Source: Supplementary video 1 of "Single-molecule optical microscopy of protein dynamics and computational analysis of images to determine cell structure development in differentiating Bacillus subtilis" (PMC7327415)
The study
The authors use fast single-molecule fluorescence microscopy (Slimfield) on live Bacillus subtilis during sporulation to study where the membrane phosphatase SpoIIE is, how it moves and how many molecules are present.

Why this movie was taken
It is one of three example movies the text cites together for the Slimfield data. Cells carry a chromosomal fusion of SpoIIE to the yellow fluorescent protein mYPet, most likely the green signal here. Cells were sampled on agarose 2 h after sporulation onset, at room temperature, and excited at 514 nm. The file caption gives no details, so the strain and sporulation stage of this cell are not known. One rod-shaped outline of white dots is shown, probably the segmented cell boundary. Sampling is 5 ms per frame; the printed clock runs from 0 to 345 ms. Camera pixels are 80 nm; the white bar is presumably a scale bar, length not stated.

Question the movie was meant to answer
How is SpoIIE-mYPet fluorescence distributed within a live cell, and how does it change over milliseconds?

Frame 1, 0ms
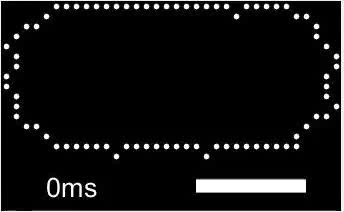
The system is a single Bacillus subtilis cell taken 2 h after starvation triggered sporulation, when such cells typically divide asymmetrically into a small forespore and a larger mother cell. SpoIIE, a phosphatase with ten membrane-spanning segments, links that division to cell fate. Other work shows that it joins FtsZ near one or both poles, becomes part of the polar septum and, once division is complete, passes to the adjacent forespore pole, where it is protected from proteolysis (PMC4714977). There it dephosphorylates SpoIIAA, which frees the sigma factor σF from its inhibitor SpoIIAB and starts forespore gene expression.

With SpoIIE fused to mYPet, the experiment asks where the protein sits and whether it moves as small diffusing assemblies or stays held at a septum or pole. Sampling every 5 ms is fast enough to catch diffusion in the membrane, but far too fast to see septation or engulfment.

At 0 ms the cell shows no detectable SpoIIE-mYPet anywhere inside its rod-shaped outline. This probably means the fluorophore is not yet being excited, rather than that SpoIIE is absent; signal below the display threshold is also possible. The authors drew a line of dots across two other cells from this study, probably marking a septum, but none across this one. They therefore probably found no septum here, although an early or forming one cannot be excluded.

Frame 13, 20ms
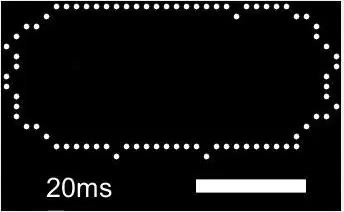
SpoIIE-mYPet still gives no convincing signal from 0 to 20 ms: no membrane rim, septal band or polar focus rises above background anywhere in the cell. The cell cannot have changed its SpoIIE content in this time, because making the protein and maturing its fluorophore take minutes, so the continued darkness says nothing about whether SpoIIE is present.

The dark spell does argue against a large SpoIIE pool being excited and displayed at this contrast. Bleaching within the movie cannot explain it either, since no bright phase came first. The likeliest reading remains that 514 nm excitation has not yet reached the cell, with a signal too weak for the display as the alternative. If excitation is the cause, fluorescence should appear abruptly and already be distributed where SpoIIE sits; that onset would mark illumination, not recruitment. SpoIIE's location and mobility therefore remain unknown.

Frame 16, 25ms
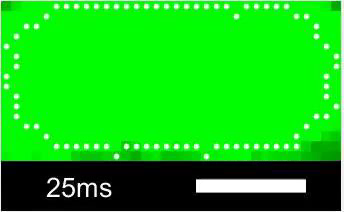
The cell's fluorophores have almost certainly just come under 514 nm excitation: the whole cell goes from dark to display-saturating within one 5 ms step, which supports illumination onset and makes a signal simply too weak for the display unlikely. Neither synthesis nor recruitment could do this. Even a fast membrane protein diffusing at about 1 µm²/s would move only 0.1–0.2 µm in that time, so SpoIIE-mYPet was probably already present throughout the dark period.

Emission seems centred on the cell, because it weakens only near or beyond its boundary, along one flank and toward some outer corners. The spill past the outline is probably optical blur, with some background. Some of the light may also be cellular autofluorescence, which cannot be separated from mYPet here.

Saturation hides any septal band, polar focus or membrane rim, so this uniform brightness does not show that SpoIIE is evenly spread. Photobleaching should reveal its distribution if the signal falls back into range.

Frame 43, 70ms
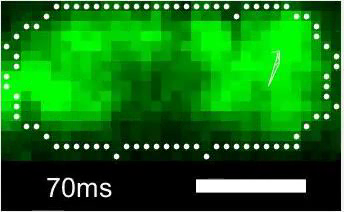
SpoIIE-mYPet's uneven distribution is emerging as its fluorophores photobleach under the intense excitation. Emission falls out of saturation within about 45 ms, far too fast for SpoIIE degradation. It fades first along one flank, then through mid-cell, leaving most signal toward both ends by 70 ms, when mid-cell averages about three quarters of the level at the ends. More SpoIIE probably sits there, though stronger illumination at mid-cell could contribute.

Near one end, a bright zone crosses much of the cell's width. It peaks about 0.35 µm inside the pole, where a polar septum would lie, but at half height it stretches from about 0.15 to 0.85 µm. That is broader than a blurred septum should be, although parts still at display saturation widen it. Signal in the polar membrane and separate patches could produce it equally well. The opposite pole keeps a patch, and other patches remain between.

The fine lines are probably computed tracks of SpoIIE assemblies. The mid-cell and opposite-pole tracks end early, perhaps through bleaching or loss of detection. The one in the transverse zone goes back and forth over about 0.3 µm, mostly across the cell. Motion within a septum or around the polar membrane would both allow this, and localization error in such crowded signal could exaggerate it.

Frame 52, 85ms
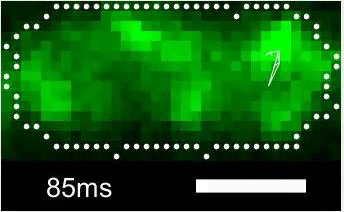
SpoIIE-mYPet keeps bleaching, and this thins a crowded signal into separate patches. The pole opposite the tracked zone is still bright at 75 ms and dims faster than that zone, but at 85 ms its patch remains clearly above the typical level of the cell, so SpoIIE there is still supported.

In the transverse zone near the other end, a bright focus at one side stands out at 80 and 85 ms, with a weaker patch across the cell from it that brightens slightly at 85 ms. That pair could be the edges of a septal ring or disc seen side-on, though one frame cannot establish this.

The focus stays at display saturation and emerges because its surroundings bleach, so its own brightness cannot be followed. Bleaching cannot explain why patches on both flanks of mid-cell brighten by 85 ms while the cell as a whole fades. SpoIIE assemblies probably move in the membrane and overlap for a few milliseconds, but blinking, changes in focus and photon noise remain alternatives.

The track steps about 0.1 µm toward mid-cell by 75 ms and then keeps within that short distance through 85 ms. This fits slow or confined SpoIIE, as well as a persistent bright spot.

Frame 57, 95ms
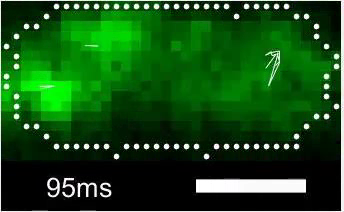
SpoIIE-mYPet's visible pattern changes twice within 10 ms. At 90 ms the cell as a whole brightens slightly, and a chain of patches along one flank and across mid-cell joins the still-bright focus of the tracked zone, which reaches toward the pole tip. By 95 ms that end has lost nearly half its signal and sinks to the level of the rest of the cell, while the patch at the opposite pole brightens to saturation. Too little time passes for protein to cross the 2–3 µm cell, so different local molecules are probably dominating: some bleach or blink off, while others recover or diffuse into focus or into overlap.

The zone's weaker partner across the cell no longer stands out at 90 ms, which weakens the septal-edge reading. The return of signal at the opposite pole strengthens the case for SpoIIE there.

The tracked zone gains one longer step of roughly 0.17 µm. The opposite-pole track moves only about 0.1 µm, consistent with slower or confined SpoIIE. A mid-cell link spans about 0.25 µm, surprisingly far for a membrane protein in 5 ms, and may join different assemblies.

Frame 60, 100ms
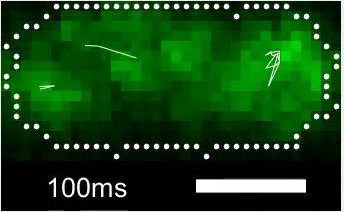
SpoIIE-mYPet's pattern swings back within 5 ms, so the reversal at 95 ms was probably fluctuation among the remaining emitters rather than relocation. The opposite pole drops from saturation to a weak patch. The tracked zone regains a broad signal, with its brightest part on one side toward the pole tip. Irreversible bleaching therefore cannot fully explain that zone's dimming at 95 ms. Blinking, movement through focus and photon noise remain possible.

The two end tracks stay local: each gains a step of roughly 0.1 µm, the opposite-pole track nearly retracing its path. This supports SpoIIE being slow or confined near both ends, although errors in locating dim spots could produce similar steps.

The mid-cell track instead jumps about 0.3 µm as its former bright patch vanishes and separate patches appear closer to mid-cell. That would imply diffusion near 5 µm²/s, implausibly fast for a multi-pass membrane protein, so it probably links different assemblies. No septum is resolved.

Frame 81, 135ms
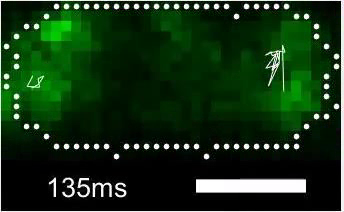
SpoIIE-mYPet is increasingly concentrated toward the cell's two ends. By 135 ms the mid-cell patches, present at 100 ms and producing brief tracks until 125 ms, have faded until mid-cell averages about half the level at the ends, a stronger contrast than at 70 ms. This strengthens the case for polar enrichment, though faster bleaching at the beam centre could also empty mid-cell.

The opposite pole surges from weak to saturated by 105 ms and dims by 115 ms, so molecules there probably recovered from dark states or moved into focus. A new track then wanders within about 0.15 µm until 135 ms, the best evidence yet for confined SpoIIE, while a separate focus appears at that pole's shoulder.

At the other end, a focus on one flank strengthens from 110 ms, becomes the brightest spot in the cell at 130 ms and loses most of its signal within the next 5 ms. A patch then brightens across the cell as the long track leaps about 0.36 µm, probably joining different assemblies.

Other work describes SpoIIE rings near both poles before only one site divides (PMC4945075); signal at both ends fits that, but no ring or septum is resolved.

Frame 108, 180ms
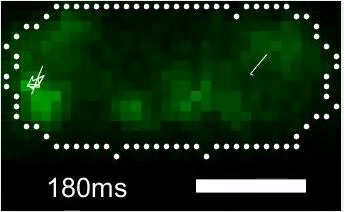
SpoIIE-mYPet is now brightest at the pole that had been fluctuating, opposite the transverse zone, which averages roughly twice the other end from 135 to 180 ms. Its shoulder focus is gone by 140 ms, but the tip patch beside it brightens to a peak at 155 ms, stays prominent until 170 ms and dims by 180 ms. The whole cell gains nearly half its signal between 135 and 155 ms, with mid-cell patches reappearing too. Bleaching cannot do this; molecules probably leave dark states or enter focus, although fluctuating illumination is possible.

The track at that pole survives throughout, staying within about 0.17 µm until 170 ms. In other work, mobile B. subtilis proteins with six or seven membrane spans diffuse at about 0.3–0.4 µm²/s (PMC6120080), which would carry them some 0.2 µm in those 35 ms. The track therefore gives only modest support for slow or confined SpoIIE, also because it ends with an excursion of about 0.25 µm and the curved pole foreshortens motion.

At the other end a flank focus flares at 150 ms and the long track is gone by 155 ms. At 170 ms signal forms a band partly across the cell, then weakens. It lies about 0.55 µm inside the pole, deeper than the 70 ms zone, so the two do not mark one fixed septum. The 0.35 µm mid-cell link by 165 ms probably joins different assemblies.

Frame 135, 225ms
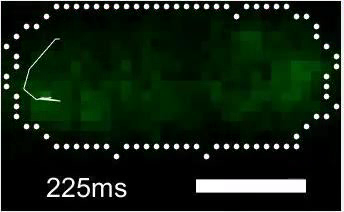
SpoIIE-mYPet is now probably down to few emitting molecules, so the pattern is set largely by which ones happen to emit. Signal dims through most of the cell at 190 ms, recovers by 200 ms and dims again at 210 ms. It returns near the transverse-zone end at 215 ms, then switches at 220 ms to two patches at the opposite end while the zone goes dim, and weakly back by 225 ms. Bleaching alone cannot account for this.

At the opposite pole, a new track curves around the cap from one shoulder to the other side by 210 ms, then moves back and forth over roughly 0.2 µm. This fits an assembly following the polar membrane, but its first long step is about 0.33 µm and ends where the signal is no brighter than the surrounding pole. Linking different molecules or following noise is likelier.

A partial band across mid-cell at 200 ms vanishes by 210 ms, too briefly to indicate a division structure. The track leaving it, with a step of about 0.35 µm, probably also joins different molecules.

At 215 ms two patches face each other across the cell about 0.55 µm inside the zone-end pole, resembling septal edges, with a third nearer the tip. None persists clearly to 220 ms, so they do not establish a septum.

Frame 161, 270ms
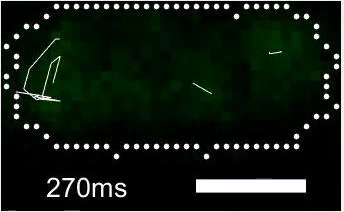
SpoIIE-mYPet keeps flickering and then fades to near background at 270 ms, as expected when bleaching leaves few active fluorophores. A patch flares on one flank of mid-cell at 230 ms, weakens through 240 ms and is gone by 245 ms, and others light nearby until 255 ms. Over this stretch mid-cell is, on average, about as bright as the ends, so the visible pattern no longer shows polar enrichment. Most of the cell is dim by 260 ms, but a compact focus flashes at the opposite pole's shoulder at 265 ms and is gone at 270 ms. Loss of SpoIIE itself would be too slow to explain this.

Near the transverse-zone end, emission shifts from the shoulder toward the tip between 240 and 250 ms. At 245 ms it spans both places, so neighbouring assemblies probably take turns emitting rather than one running along the membrane.

The opposite pole glows at one site, strongly at 240, 250 and 255 ms and more weakly between. Its return within about 0.1 µm is the best support here for SpoIIE held locally. Its track then takes steps of up to about 0.28 µm as that signal fades and the shoulder focus appears, and the mid-cell track jumps 0.3–0.4 µm by 250 ms. Both probably switch between molecules or follow noise, so the tracks now say little about mobility. No septum is resolved.

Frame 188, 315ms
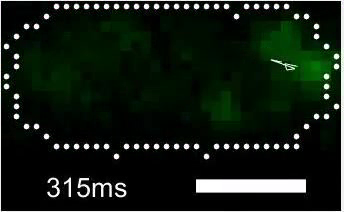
The few mYPet molecules still active in SpoIIE emit in short bursts at one place after another. Almost everything is dim at 275 ms. At 285 ms a strong focus appears on one flank of mid-cell with a weaker patch across from it, but the focus has largely faded by 290 ms, too brief to indicate a mid-cell division ring. At 295 ms the brightest spot is a compact focus near the opposite pole's shoulder, about 0.45 µm inside that pole; it is gone 5 ms later. Fluorophores there are therefore still active although that pole's long track has ended.

After another dim moment at 300 ms, SpoIIE-mYPet brightens at the transverse-zone end. At 305 ms it forms a band across much of the cell's width, about 0.2–0.35 µm inside the pole, and by 315 ms it has resolved into shoulder and tip patches. The band would fit SpoIIE near a polar division site, but it lies nearer the tip than the 70 ms zone and about 0.25 µm from where the 170 ms band lay. A septum could not move that far in this time, so blurred signal from the polar membrane explains it at least as well.

A new track there stays within about 0.25 µm, consistent with confinement, but it ends between the patches and may mix their signals.

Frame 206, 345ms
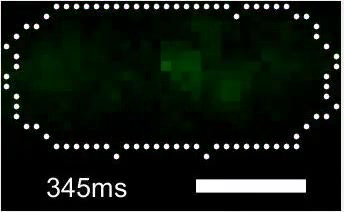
The last active mYPet molecules on SpoIIE are emitting sporadically, so the final pattern shows who is still fluorescing rather than where most SpoIIE sits. At the transverse-zone end, the tip patch lasts to 320 ms and fades by 325 ms. A weak patch appears in that region at 335 ms and sharpens to a focus at 340 ms, with one tiny track step, then has gone by 345 ms. No band forms there again.

On one flank of mid-cell, a patch holds within about 0.1 µm from 325 to 335 ms, suggesting a slow or confined assembly away from the poles, then bleaches, blinks off or leaves focus. At 330 ms two other foci appear on the opposite flank, and neither persists at 335 ms, so most of the remaining emitters are seen only briefly. The opposite-pole track jumps about 0.3 µm through weak signal before shorter steps, so it probably joins different molecules.

The movie ends with two weak patches near mid-cell and both poles dim. SpoIIE signal has appeared throughout the cell, sometimes locally held, but no septum or sporulation stage is established.

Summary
SpoIIE couples asymmetric division to cell fate: other work shows it joins FtsZ near the poles, then passes to the forespore pole and dephosphorylates SpoIIAA there, releasing σF (PMC4714977). This movie samples SpoIIE-mYPet for 345 ms, far too briefly to follow septation or signalling. The cell is dark to 20 ms and saturated at 25 ms. Two other cells of the study switch on at the same clock time, so this is almost certainly the start of excitation and the protein was probably already there. By 70 ms, photobleaching leaves more signal toward both ends, including a broad transverse zone peaking about 0.35 µm inside one pole. Fluorescence keeps falling, but regions repeatedly dim and recover: the two ends reverse at 95 ms and swing back at 100 ms, and whole-cell signal rises by nearly half between 135 and 155 ms. By 225 ms few emitters probably remain. Later bursts include foci at the opposite pole's shoulder (265, 295 ms), one on a mid-cell flank (285 ms) and a short-lived band at the transverse-zone end (305 ms). Two weak patches near mid-cell remain at 345 ms. Some tracks stay local; many long steps probably join different assemblies.

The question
Partly answered. SpoIIE-mYPet signal is uneven, with patches near both ends and along mid-cell. End enrichment is strongest from about 100 to 185 ms, when mid-cell averages 60–65% of the ends, and is gone by 220–250 ms, when few emitters remain. Stronger bleaching at the beam centre could contribute to it. The 25 ms saturation hides the starting distribution. No septum is resolved, and band-like signals near one end peak at different depths (0.37, 0.56 and 0.27 µm at 70, 170 and 305 ms), so they do not mark one fixed site. In the two other cells, which are drawn with a dividing line, one compartment stays brighter throughout nearly all the decay; here the brighter end changes. Over milliseconds, total emission falls mainly by photobleaching, while much of the changing patch pattern is renewed within about 10 ms through blinking, diffusion, focus changes or noise. Confinement near one pole has modest support from a track within about 0.17 µm at 115–170 ms. The movie does not give reliable diffusion rates, molecule counts or the sporulation stage; 225 and 345 ms show mostly which fluorophores survive.

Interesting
First, signal at both ends, strongest at 100–185 ms, could mean SpoIIE occupies both potential division sites before one is chosen, as rings near both poles do in other work (PMC4945075). The absence of a drawn septum fits this. Confidence is low to moderate. Imaging it with labelled FtsZ and a membrane dye, under measured, even illumination, would test this.

Second, a pole-restricted track (115–170 ms), repeated emission from one site at that pole (240–255 ms) and a mid-cell patch held within about 0.1 µm (325–335 ms) could reflect SpoIIE tethered or in large, slow assemblies, even away from the poles. Confidence is low to moderate at the pole, because published mobile multi-pass proteins would spread only about 0.3 µm in the track's lifetime (PMC6120080), and low at mid-cell. Sparse labelling with longer tracks, comparing wild type with mutants defective in SpoIIE oligomerization or in the polar anchor DivIVA, would test this.

Third, patches recover while the cell bleaches, as at the opposite pole at 95 and 105 ms. Local exchange of SpoIIE could do this, but blinking is at least as likely, since a related yellow fluorescent protein blinks over milliseconds (PMC4571581); confidence in exchange is low. Fixed cells and immobilized mYPet would reveal blinking, and photobleaching one pole in live cells would measure exchange.

